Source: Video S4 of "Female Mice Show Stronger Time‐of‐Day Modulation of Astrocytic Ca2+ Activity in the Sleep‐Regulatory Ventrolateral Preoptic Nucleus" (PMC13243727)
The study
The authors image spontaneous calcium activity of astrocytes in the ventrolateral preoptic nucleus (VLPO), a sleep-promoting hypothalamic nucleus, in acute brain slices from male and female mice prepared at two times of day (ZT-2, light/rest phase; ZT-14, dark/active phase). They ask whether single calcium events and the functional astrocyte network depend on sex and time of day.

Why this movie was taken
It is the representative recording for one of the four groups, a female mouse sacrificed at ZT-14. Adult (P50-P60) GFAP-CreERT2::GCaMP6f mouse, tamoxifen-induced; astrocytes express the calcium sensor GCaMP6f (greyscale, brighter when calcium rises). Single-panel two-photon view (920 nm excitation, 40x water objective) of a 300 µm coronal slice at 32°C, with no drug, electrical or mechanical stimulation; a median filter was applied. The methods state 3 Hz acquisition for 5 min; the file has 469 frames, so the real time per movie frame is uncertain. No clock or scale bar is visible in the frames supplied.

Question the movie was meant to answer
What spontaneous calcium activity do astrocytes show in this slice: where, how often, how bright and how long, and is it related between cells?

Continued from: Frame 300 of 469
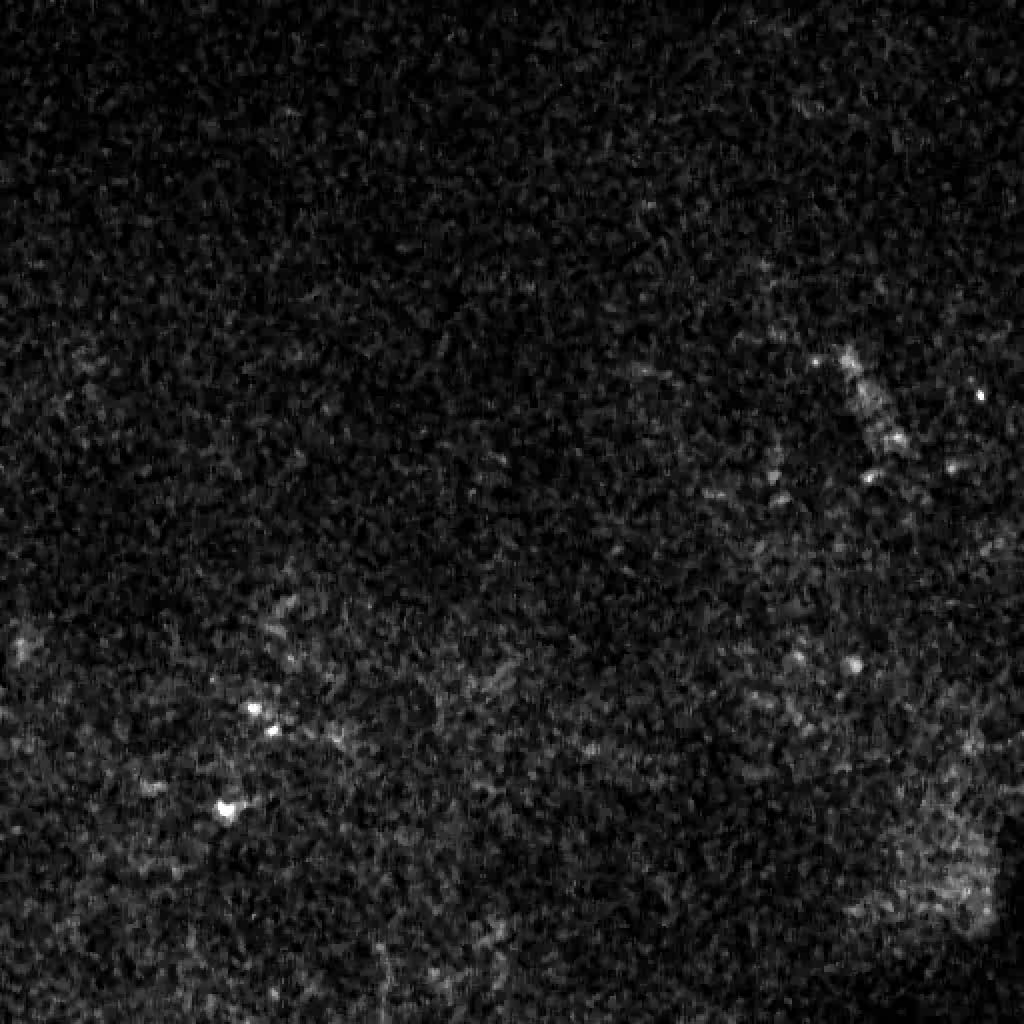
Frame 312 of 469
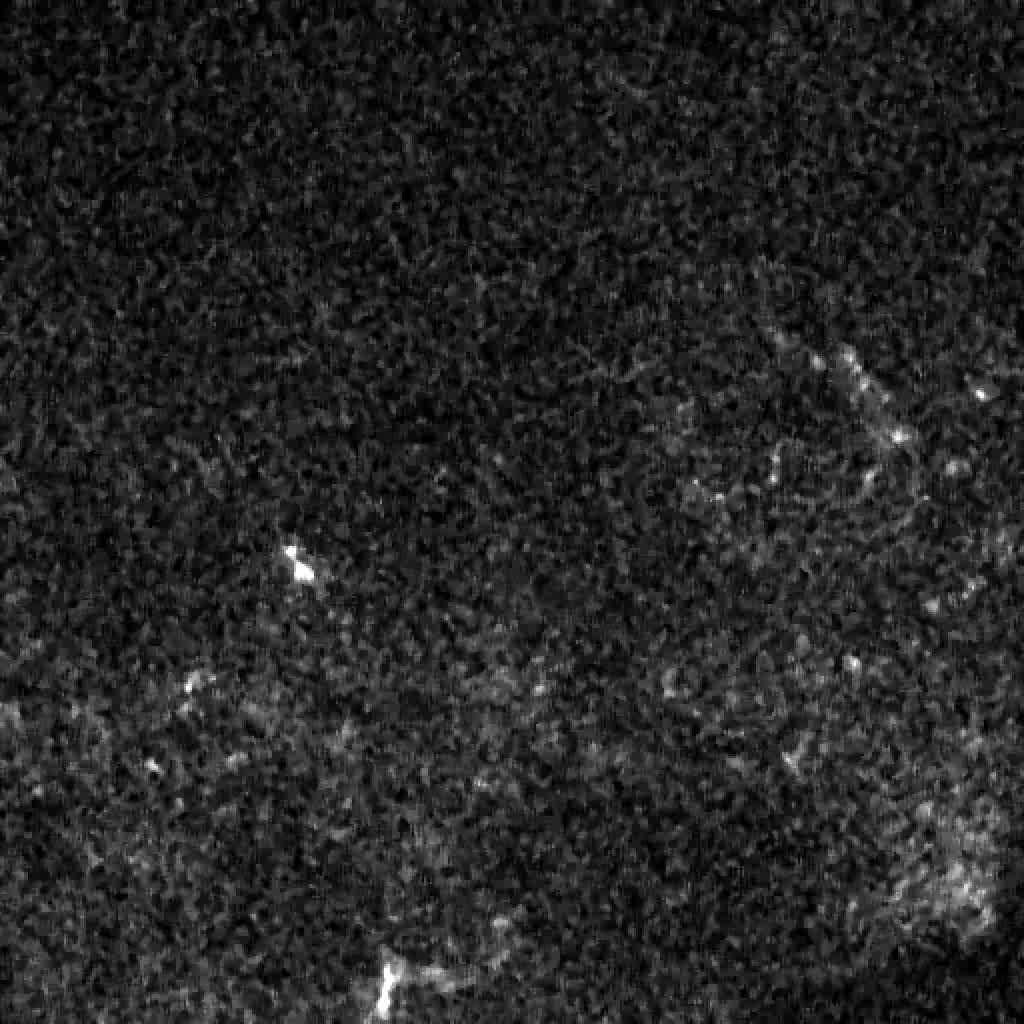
The branched margin astrocyte fires again, and calcium once more enters it from the arm that leaves the imaged field. The cell's outline is at baseline through frame 307. The outer end of this arm brightens at 308, the arm is a sharp line at 309–310 as the hub begins, and the hub peaks at 311; by 312 the signal is already fading, with a weak side arm visible. The inner arm barely responds, so this is a smaller event than at 286. Rapid onset without a build-up fits a discrete release in the process that reaches the soma within two or three frames; renewed transmitter input to the arm could start it.

The three compact sites end quickly: the pair merges into a short profile at 302 as the lower one weakens, and all are largely lost by 304. A site beside them flares at 306–307 and is diffuse by 308, while one nearby, active at 302, returns at 310, suggesting store recovery.

Toward the dimmer tissue, the recurrent thin process lights up at 306–308 and fades as a separate compact site ignites at 310, becoming two-lobed by 312. Recruitment is possible, but no signal bridges them. The diffuse territory persists.

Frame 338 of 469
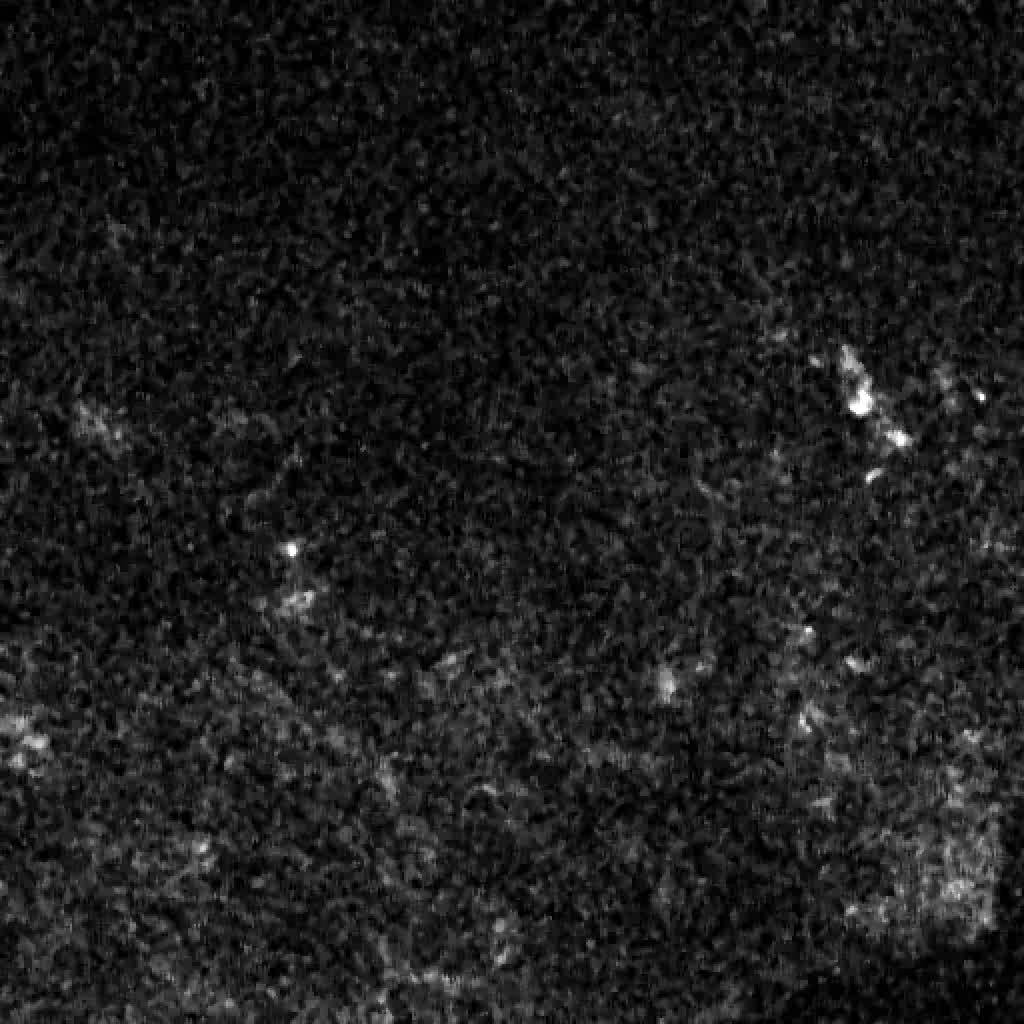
The astrocyte carrying the beaded process now adds a calcium rise to its steady signal. A rounded swelling midway along the process brightens from about frame 333 and is about twice its earlier brightness by 338. Its lower end has been bright since about 316. The upper beads, the short neighbour and a fixed spot nearby do not brighten with the swelling, so local calcium release explains it better than a focus shift.

Toward the dimmer tissue, the two-lobed site collapses by 316 and is lost by 325. A compact spot relights close to the same place at 338, with a branched patch below it that was weakly active at 334. Store recovery and renewed release would fit. At the outer neuropil margin, a site bright at 326–331 is weak at 334 and active again by 338. The hub of the arbor that surged at 200 gives an intense short profile at 327–331, which ends as a small arc of branches and is gone by 333–334, and the compact site nearby flashes at 336–337.

The margin astrocyte's event is over by 314, leaving only its faint outline, so its branched release was transient. A branched site above the diffuse territory flares at 316–317.

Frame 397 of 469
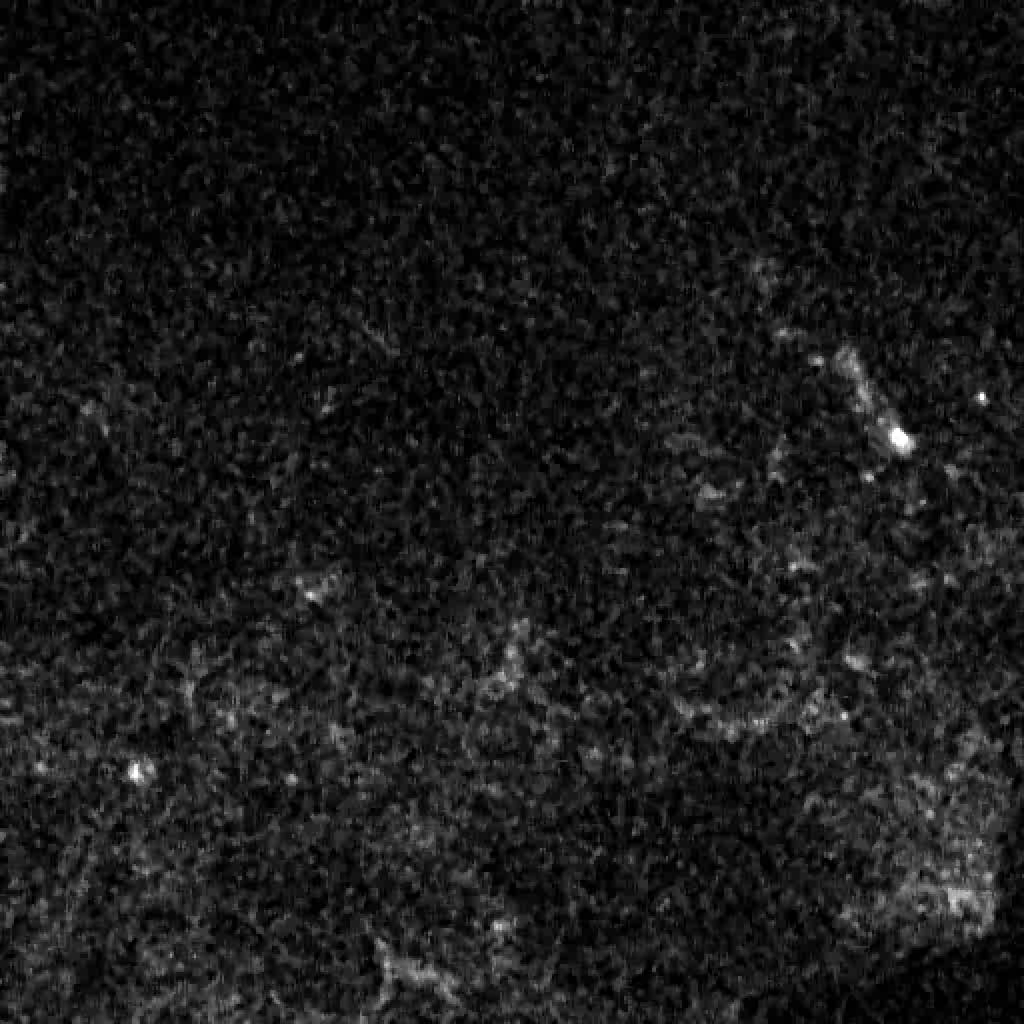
Astrocytes far from the beaded branch now sustain activity at one site, while other events remain brief. A compact site that flashed at 336–337 fires again from about frame 358, dips near 364–365, spreads into branched neighbours by 370–377 and stays strong to about 388; it is lost by 392. This is by far its longest response in the recording so far, and fits repeated store release recruiting nearby branches. At the outer neuropil margin, another site builds from 336 to a bright peak at 342 and is gone by 346–347. Toward the dimmer tissue, the relit spot and the patch below it form a two-lobed profile by 358, vanish by 367 and return weakly by 387.

The branched margin astrocyte, quiet since 313, fires again at 390–396: outer arm first, hub and inner arm within a frame, with the hub outlasting both. It again looks like a process signal reaching the soma.

Above the diffuse territory, compact sites at 367 are followed by a curved process at 377, then a broad, faint arc at 397. Related branches may be recruited in turn, but no travelling front is resolved.

The beaded process's swelling stays bright to about 348, dims, returns at 385–391 and fades again by 397 as the lower end becomes brightest. The upper beads and a fixed spot hold steady throughout, so separate calcium rises within one process remain the better explanation.

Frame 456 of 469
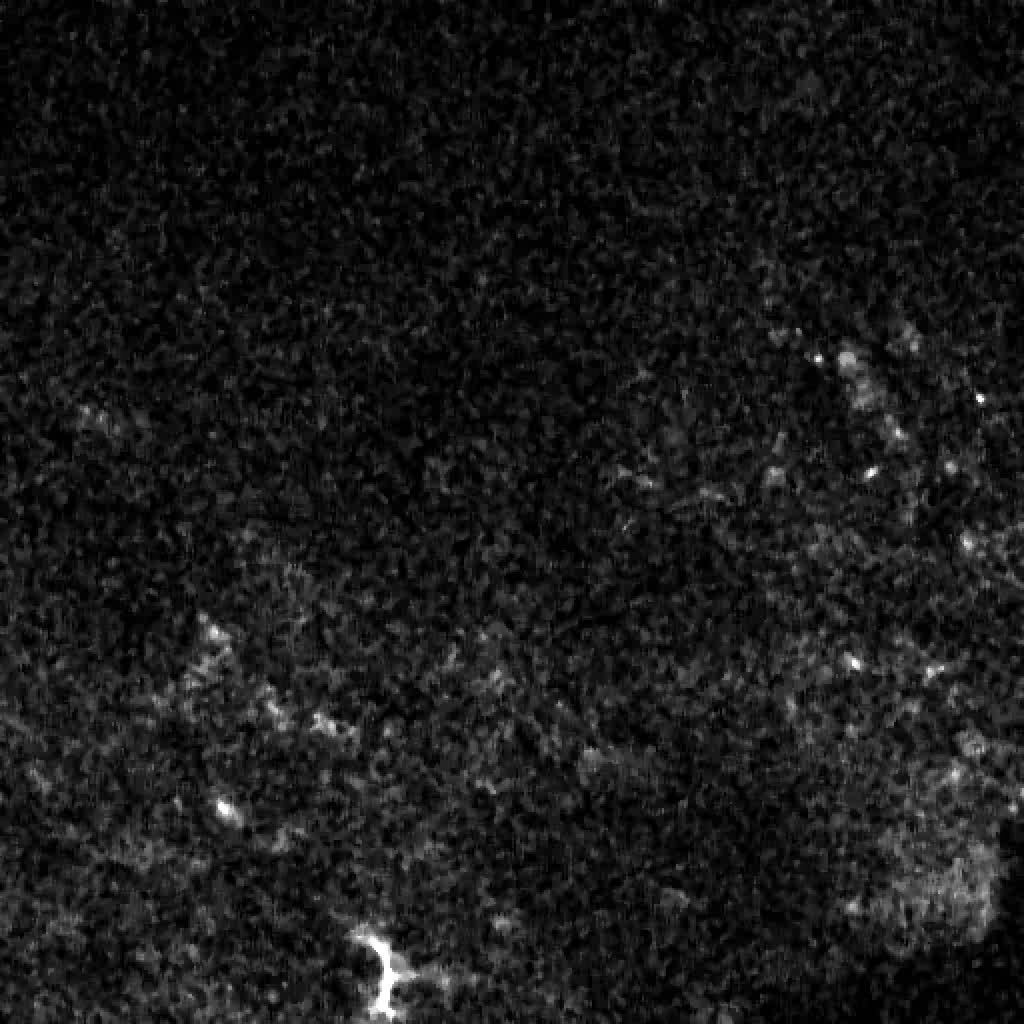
The branched margin astrocyte fires repeatedly and ends the interval in a second large event. Its outer arm flashes alone at frames 411–412 and 422–424. At 433–437 the outer and side arms are active with the hub quiet; the inner arm joins at 438–440, and only then does the hub fill, at 440–442, while the arms fade. After about eight quiet frames the outer arm returns at 451, the inner arm at 454–455, and by 456 both join through the bright hub. Calcium thus converges from separate processes on the probable soma. In cortical and hippocampal astrocytes, arbor signals likewise spread to the soma when enough of the arbor is active (PMC11649242, PMC11089000), so a similar threshold is plausible here.

Above the diffuse territory, branched sites recur at 402, 422 and 427–429, and a wide cluster lights up at 440–444, the largest event yet seen there, within a frame or two of the margin cell's hub. The tissue between them stays dark, so coincidence is as likely as coupling. Far from the beaded branch, a site at the neuropil margin is bright at 399–409 and several branched profiles are active together at 433–436.

The beaded process's lower end dims after about 418, while the swelling midway along it rises briefly at 452–453.

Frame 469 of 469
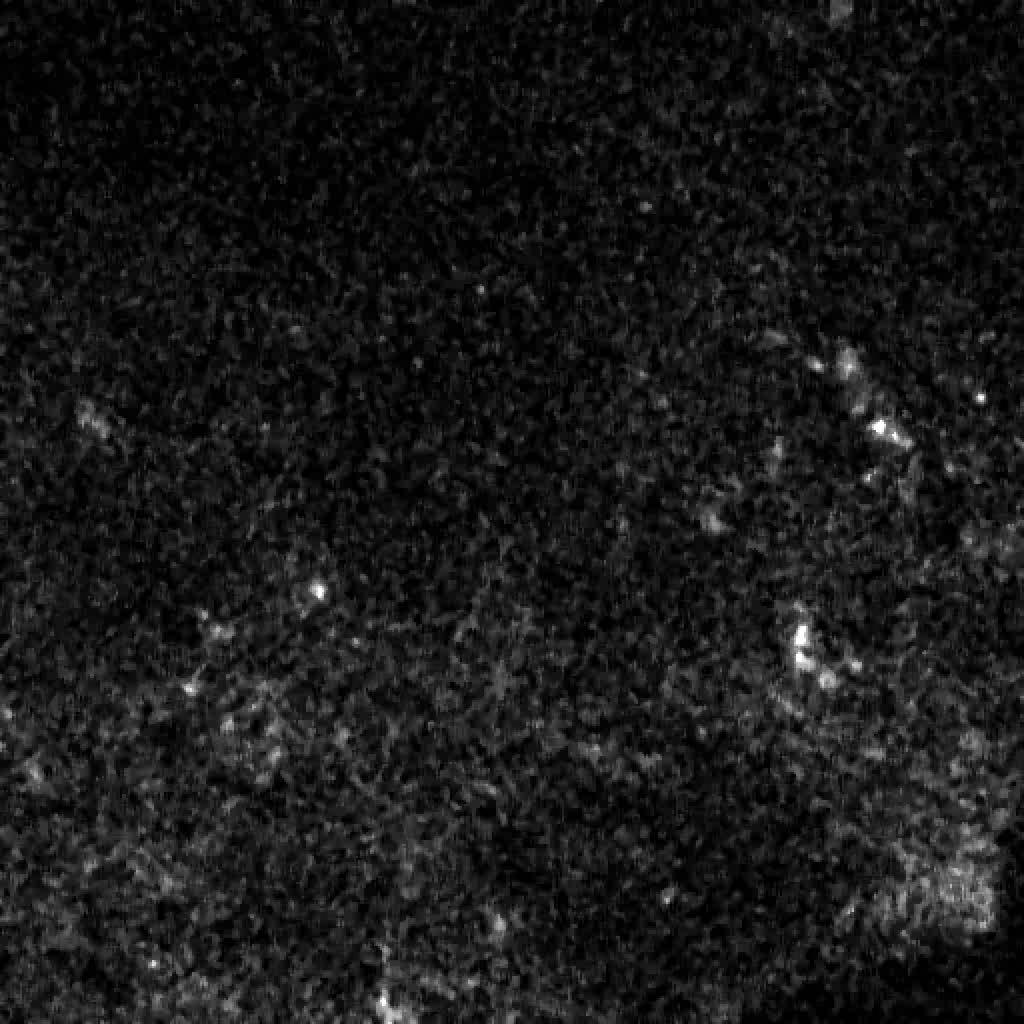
The branched margin astrocyte completes its strong calcium event. Hub and arms are all bright from frame 457, the arms then thin, and the triangular hub, probably the soma, is left brightest at 460–461. Only a faint branched outline remains at 463, so clearance or closure of store release takes about two frames. The outer arm relights at 468–469, consistent with partial store recovery, though renewed input could do it.

Astrocyte branches far from the beaded process exchange activity among close-set sites: a pair at 460, a curved profile at 463, another site at 465 and a compact spot at 469. Near the diffuse territory, edge sites active at 458–460 fade, then the branch cluster that surged at 440–444 lights up again as a curved, branched profile by 469. Related branches may be recruited, but no front is seen between sites.

The beaded process's lower end strengthens again from about 460 while its short neighbour does not, as in its earlier independent rises.

Across the recording, this unstimulated network shows mostly brief local events at sites that fire again and again, with occasional arbor-scale surges. Within the margin astrocyte, calcium repeatedly passes from processes to the probable soma; coupling between cells remains unproven.

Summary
VLPO astrocytes use cytosolic calcium as an internal signal, and GCaMP6f shows it rising in this slice without any applied stimulus. Release from IP3-gated stores, followed by pumping, is the likely mechanism but was not tested. From a mostly quiet start, scattered sites flicker, and a longer response runs beside the diffuse territory at the slice edge around frames 50–79. Much of the strongest activity then comes from one branched astrocyte at the outer margin of the neuropil, whose hub, probably its soma, fires about ten times: near 74–78, 138–142, 163–168, 230–233, 255–267, 282–293, 310–313, 391–396, 439–442 and 455–462.

A second arbor, in the neuropil, gives the widest surge: it builds from 196, joins two nodes by fine branches at 200 and clears by about 205. Beside the diffuse territory, one site stays strong from 204 to 231, and a branch cluster surges at 184 and 440–444. Brief local events continue to frame 469. Abrupt changes in overall brightness also occur outside the slice, so they are not calcium. At 3 Hz the file would last about 2.6 minutes; if it spans 5 minutes, each frame is about 0.64 s.

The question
The movie answers this partly. Events occur mainly in the brighter neuropil, at the margin astrocyte and beside the diffuse territory, while few appear in the dim tissue, where low expression could hide them. Sites recur rather than appear at random: one thin process fires at least twelve times for one to about six frames, and a compact neuropil site fires a dozen times or more, usually for 2–10 frames but once for about thirty (358–388). The longest strong responses last about 20–30 frames (58–76, 204–231, 358–388). The brightest are soma-scale events of the margin cell (139, 166, 286, 458) and the arbor at 200, but their signal reaches the display limit, so they cannot be ranked reliably or given as ΔF/F.

Activity is related within short distances. Neighbouring points rise and fall together, but this falls to chance beyond about a tenth of the field width, roughly the extent of one arbor. Distant pairs overlap no more than expected by chance overall, so this recording gives no sign of network-wide synchrony and cannot prove coupling between cells. It does not exclude rare links between a few sites. One recording cannot address sex or time of day.

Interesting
1. Calcium repeatedly enters the margin astrocyte's probable soma from its processes. In nine of ten hub events at least one arm brightens first, by one to about twelve frames, and several arm signals (for example 103–107, 218–220, 422–424) stop before the hub. In cortex, arbor signals reach the soma when more than about 23% of the arbor is active, and IP3R2 is needed for the surge (PMC11649242); hippocampal astrocytes also integrate toward the soma (PMC11089000). I am confident of the order, less that a threshold causes it. Faster volume imaging with a structural dye, graded IP3 uncaging and IP3R2 deletion would test it.

2. The same places fire again after long silences: the slice-edge site at 58–76 and 204–231, and the hub of the frame-200 arbor near 136, 162, 200 and 329. These may be hot spots with dense stores or steady input. I am fairly sure of the recurrence, unsure of the cause. Store depletion and synaptic blockers would separate the two.

3. The beaded process behaves as several compartments. A swelling midway brightens at 333–348, 385–391 and 452–453, and the lower end at other times, while the upper beads and a nearby fixed spot show no matching rises. Local calcium fits this better than a focus shift, and the process could be an endfoot sheath along a vessel. I am moderately sure of the calcium, not of the vessel. Vascular dextran, a calcium-insensitive second label and volume imaging would test both.

